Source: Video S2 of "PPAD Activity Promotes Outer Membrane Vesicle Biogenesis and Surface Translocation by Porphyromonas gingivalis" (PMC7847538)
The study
The authors ask whether PPAD, a secreted enzyme that converts arginine to citrulline (peptidylarginine deiminase), has a role in how the oral anaerobic bacterium Porphyromonas gingivalis switches between sessile growth and migration over a surface. They compare strain 381 with a mutant in which the ppad gene is deleted.

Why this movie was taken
It is one of a set of short, fast recordings of the two strains under surface translocation conditions. This one shows the deletion mutant (label: P. gingivalis 381 Delta ppad). A small dot of cells on a coverslip was inverted onto soft agar medium (0.3% agar), and the agar-coverslip interface was filmed inside an anaerobic chamber. Single panel, phase contrast, 100x objective, no fluorescent marker. The printed clock runs from 0 to 60 s; the stated interval is 15 ms, but the file has 373 frames, about 0.16 s apart. The exact time after inoculation is not stated. There is a scale bar, but its value is not legible here.

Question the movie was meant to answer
How are cells of the ppad mutant shaped, arranged and moving at this interface over one minute?

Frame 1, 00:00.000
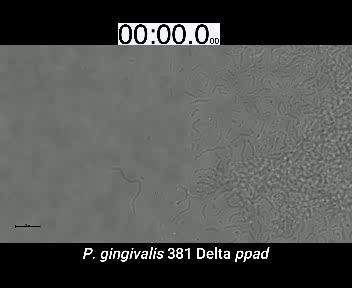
Porphyromonas gingivalis is an anaerobic oral bacterium that lives on peptides and usually grows as short rods or coccobacilli held in biofilms. It has no flagella, yet earlier work shows that strain 381 can spread between soft agar and a hard surface, a behaviour linked to its type IX secretion system. That system also exports the Arg-gingipain proteases and PPAD. Gingipains cut proteins after arginine, and PPAD converts the exposed C-terminal arginines to citrulline, removing their positive charge. Losing PPAD could therefore alter surface proteins, adhesion or the peptides cells sense; the movie asks how such cells are built, arranged and moving.

At the start, the mutant colony already has a loosened margin. Behind it, cells pack into a dense, probably multilayered mass; toward open surface they thin into a zone of separate cells, many slender, curved and clearly longer than a typical coccobacillus. Neighbours lie parallel in places but share no overall direction. One long, kinked filament or end-to-end chain lies well ahead; septa cannot be resolved, and compression may hide fainter cells there. These outliers could have migrated, grown outward or been left when the drop was placed, and one frame cannot show whether anything moves.

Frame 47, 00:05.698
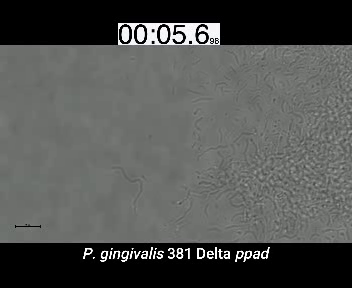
The mutant's cells mostly hold their places: the far filament, the sinuous margin cell and most slender cells in the loosened zone keep their shape and relative position. They are probably adhering to the coverslip or pinned by the agar. The whole picture is being slowly enlarged, scale bar included, so the shared outward shift of cells is not migration.

Two places do change. The upper of the two paired rods behind the margin starts oblique to its neighbour and begins to swing toward parallel, as a rod held at one point could. Inside the dense mass, the fine pattern of packed cells shifts slightly within four seconds, more than it does around the filament. Growth is far too slow to explain this, so cells there are being displaced; self-propulsion, pushing by neighbours and liquid movement between layers are all possible.

A slender cell already bridges the tip of the tongue and the branched-looking group at the margin. No collective outward advance is visible.

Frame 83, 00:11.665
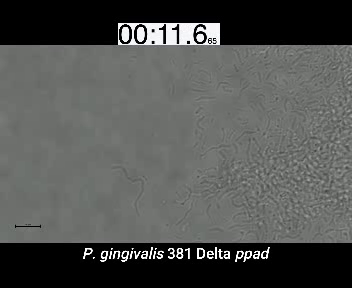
The mutant's loosened zone is largely a fixed arrangement of slender cells rather than a moving population. The sinuous margin cell, the long cell reaching toward the dense mass and the fan of short cells beside it all keep their shape and relative spacing; the fan was already there at the start. Some of these cells lie only a few cell widths from the mass, so holding fast is not limited to outliers.

Movement is confined to small sites. The upper of the paired rods finishes swinging and now lies almost parallel to the lower rod, which keeps its own angle; a rod tethered at one point and free at the other could do this. At the lower margin, a slender cell steepens, perhaps pivoting while partly attached.

The dense mass keeps changing its internal pattern with no common direction of drift. The bridge between the tongue and the branched-looking group remains, the far filament stays in place and the mass gains no ground, so these movements do not add up to spreading.

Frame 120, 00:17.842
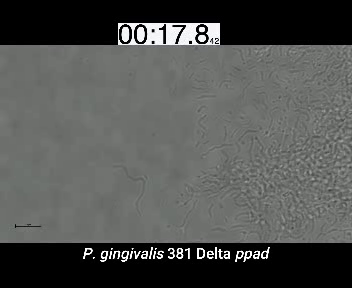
The mutant's cells change in a few local spots while most of the loosened zone stays fixed. In the sparse clearing behind the sinuous margin cell, faint curved cells become visible late in the interval where few could be made out before. Cells may have slid in or dropped into the focal plane; they are so faint that image compression also affects how many can be seen.

At the margin, the branched-looking group is being remodelled. Its upper arm, straight at first, folds into a narrow hook, and the slender cell's outer end bends into a foot. Both suggest bodies anchored at one point with a flexible free end. The bridge joining this group to the tip of the tongue becomes faint and broken, so that contact is loosening.

The sinuous cell, the long cell near the dense mass and the far filament hold their places. The mass continues to change inside without extending. Bending and contact loss could come from the cells or from liquid moving past them.

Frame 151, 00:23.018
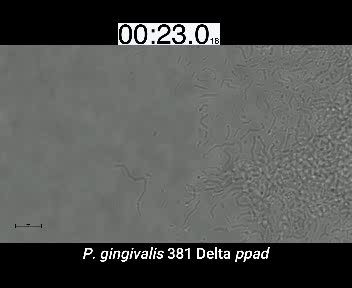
The mutant's tongue loses its contact with the margin. The slender cell that bridged its tip to the branched-looking group can no longer be followed across, and an open gap lies between them by the end. The cell probably retracted or turned out of the plane; either way, side-by-side packing in the tongue is not producing outward movement.

The branched-looking group keeps its curled upper arm, and the slender body below it holds its bent foot. In the clearing behind the sinuous cell, the faint curved cells change again, but they lie near the limit of detection and compression may exaggerate their arrival and loss.

Around these sites the arrangement is stable: the sinuous cell, the long cell reaching toward the mass, the short cells fanned beside it and the far filament all stay put. The mass goes on changing its internal pattern without a shared drift, so its cells are shifting locally rather than streaming outward.

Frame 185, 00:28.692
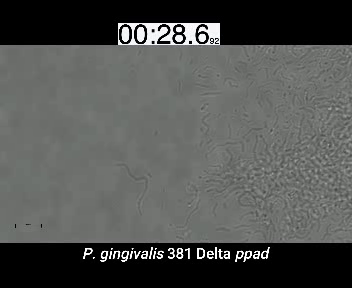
The mutant's slender cells hold strong curves without straightening. On the lower flank of the dense mass, a rounded loop that has been present since the first frame keeps its closed outline through this interval. It may be one long flexible cell bent on itself or two curved cells lying together; without visible septa or ends these cannot be told apart. Its persistence argues against a chance crossing.

At the margin, the upper arm of the branched-looking group closes into a small ring, and the slender body below it reads as one long, winding cell. Above the paired rods, a short wavy cell lies under a faint curved outline, both dim but steady in place.

The small upright cells beside the long cell, the sinuous cell and the far filament keep their positions. The tongue does not advance across the gap that opened earlier. The dense mass therefore remains the most changeable part of the layer, and what drives its cells is unresolved.

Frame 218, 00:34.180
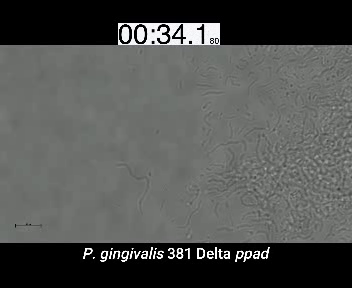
The mutant's surface-held cells continue to act as a fixed framework. The sharply kinked cell behind the paired rods, already recognisable in the first seconds, keeps its place and bend, and the short cells fanned beside the long cell are still there. Neither has just arrived, so this interval gives no example of a loose cell being captured.

Change is slow and local. The loop below the mass begins to broaden toward its inner side while staying closed, as if the bent body were relaxing or being pulled by the cells packed against it. In the clearing, a thin, pale cell becomes visible above the upper end of an upright neighbour; it may have slid in or come into focus. The ring at the branched-looking group persists.

The far filament and sinuous cell hold still, and the gap in front of the tongue remains open. The interior of the mass has by now lost roughly half of its starting pattern, without any common drift. Crowding, liquid movement and self-propulsion could each produce this.

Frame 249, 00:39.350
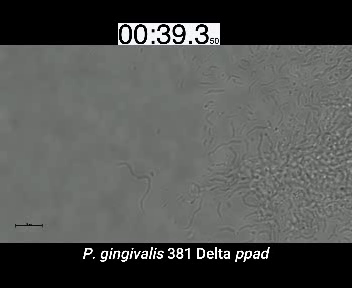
The mutant's tongue partly restores its contact with the margin. Its lowest slender cell becomes wavier and its end comes close to the branched-looking group, nearly closing the gap that was open at the start of the interval. It may have slid along aligned neighbours, been pushed from behind or come back into focus. Because a bridge already stood here in the first ten seconds, this is a contact being remade, not new ground. The rest of the tongue does not follow.

The loop beneath the mass stays closed but grows longer and more pear-shaped, so its bend is loosening gradually. Just below the tongue, a single curved cell keeps the place it has held from the beginning.

The kinked cell, the sinuous cell and the far filament remain fixed. The thin cell above the upright neighbour is still faintly visible. The layer therefore combines firmly held cells with a few bodies that bend or slide by less than their own length, and what moves them is unresolved.

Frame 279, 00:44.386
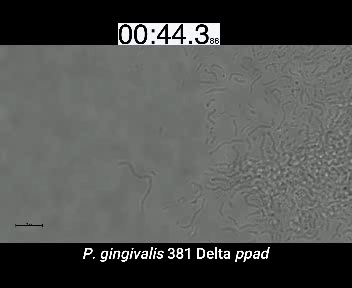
The mutant's clearest single-cell change so far is a bending cell above the paired rods. The short wavy cell there curls into a hook over about four seconds, while the curved outline over it, dim since the start, becomes dark and distinct and the two form a double arch. The outline probably moved into focus as well as shifting. The rods beside it and the hairpin-shaped cell next to them, present since the start, keep their places, so a flexible body can bend right beside attached neighbours without the layer moving as a sheet.

The tongue's lowest cell stays wavy, with its end close to the branched-looking group but no clear bridge, so the earlier approach is not followed by advance. The loop below the mass remains closed and elongated. In the clearing, the thin cell comes to lie across the upper end of the upright cell.

The far filament and sinuous cell stay anchored. Bending of one held cell fits passive jostling or liquid flow as well as self-propulsion.

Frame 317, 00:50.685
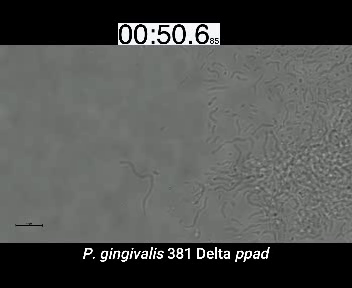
The mutant's movable cells make brief contacts with held ones. Behind the sinuous margin cell, the thin cell lies across the upper end of the upright neighbour in a T-shaped contact, darkest at about 46 to 48 s. It then shortens to a small dark body that stays above the upright cell. It may have tilted away from the surface, since a cell turning end-on looks short and dark, or slid partly out of view; a few other short bodies darken nearby.

Above the paired rods, the hooked cell extends until its lower arm almost touches the upper rod near 49 s, then draws back. The rods, the neighbouring hairpin and the kinked cell keep their places.

On the lower flank of the mass, the loop loses its clear closed outline on the inner side, the end of a slow loosening. At the margin, the arms of the branched-looking group straighten. The tongue gains no ground and the far filament stays fixed, so repeated bending and contact still produce no measurable spreading.

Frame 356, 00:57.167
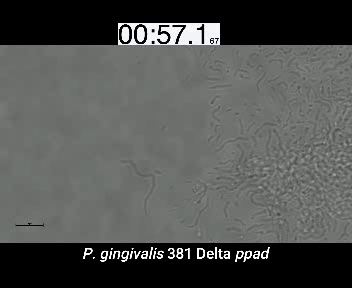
The mutant's cells cannot be followed any further here, because the recording holds its last picture from about 50.7 s: the clock and the slow enlargement run on, but the layer stops changing. Until then the dense mass altered its pattern every half second; afterwards its pattern no longer moves on. Apparent fading of the short bodies in the clearing, or changes in the margin group, over these seconds is therefore image compression, not cells leaving or breaking contact.

The held picture does record where the cells ended. Two small dark bodies lie between the sinuous cell and the upright cell, probably short or tilted cells. The double arch, paired rods, hairpin and kinked cell remain behind the margin, and the branched-looking group sits in front of the tongue. None of this shows that cells became still or that an attachment lasted longer; it only means that no new observation was made.

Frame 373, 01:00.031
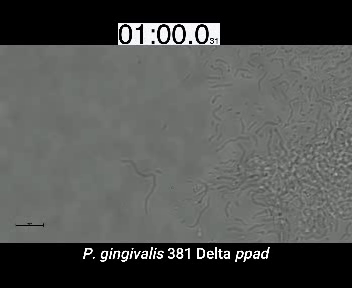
The mutant's layer gives no new information in these last three seconds, since the same picture is still held and only enlarged. The lack of motion says nothing about whether the small dark bodies behind the sinuous cell are attached, and the two slanted cells beside the upright one have not newly paired: cells stood there from the start.

The usable record is therefore about 50 seconds. Over that time the mutant shows slender, often curved cells, most of them held in place at the interface, with a few that pivot, curl or make and lose contact with a neighbour over several seconds. The dense mass behind them steadily rearranges inside, while the far filament does not move and the tongue makes no clear advance. Slower migration over hours remains possible. Whether crowding, liquid movement or the cells' own activity moves the mass is unresolved, and only matched recordings of the parent strain could show what losing PPAD changes.

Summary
*P. gingivalis* has no flagella, yet in earlier work strain 381 spread between soft agar and a hard surface. Here, Δ*ppad* cells form a dense mass fronted by a loosened zone of slender, often curved cells. Most cells in that zone stay put: the sinuous margin cell, long cell, fan, hairpin, kinked cell and far filament keep their shape and relative position. A few change over several seconds. One of the paired rods swings parallel to its neighbour (0 to about 10 s), the tongue's contact with the margin group is lost (by 23 s) and nearly remade (39 s), a cell above the rods curls into a hook (about 41–45 s), and a thin cell briefly forms a T with an upright one (about 46–48 s). A loop on the flank of the mass, present from the start, slowly loosens. The mass changes most: its fine pattern loses about half its similarity in some 20–25 s, without common drift or outward advance.

Two features limit reading. The picture is steadily enlarged, by about 11% in all, so the shared shift is not cell movement. From about 50.7 s one picture is held to the end while the clock runs on, so clock-based speeds are uncertain.

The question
The movie answers partly. Shape and arrangement are fairly clear: many cells are elongated and curved, packed tightly in the mass and loosely, in mixed orientations, ahead of it (0 and 34.2 s). Movement is small and local: cells in the mass rearrange and some margin cells bend or pivot, but most of the zone is held and nothing clearly advances between 0 and 50.7 s. Migration over hours is not excluded. The frames do not separate self-propulsion, liquid movement and pushing. A companion recording of strain 381 forming outspreading filaments looks very different: its cells rearrange almost completely between pictures about 2 s apart. Yet another 381 recording, about 120 hours into the course, is nearly still, so stage matters and the unmatched movies cannot assign the difference to PPAD.

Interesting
1. The far filament spans nearly three scale bars. It may be an undivided cell or a chain whose daughters failed to separate. Its length is measured; its structure is not. Membrane and DNA stains, with lengths compared between strains, would test this.

2. A small body beside the filament's kink is there from the start. It varies between a slanted bar and a compact dot (about 34–39 s), then looks elongated again by 44–50 s. It could be a tethered cell tilting, or changing focus and compression. Confidence is low. Focal stacks with a membrane stain would distinguish these.

3. Most single cells are held while the mass behind them shifts. Other work found that more 381 cells lacking PPAD attached to a surface early on, with more aggregates and more secreted gingipain-derived adhesins (PMC6367333). Strong adhesion in the thin zone would fit, but this movie measures no adhesin, and trapping by the agar would look the same. Time-matched tracking of both strains with inert beads, adhesin mutants and *ppad* complementation would test it.

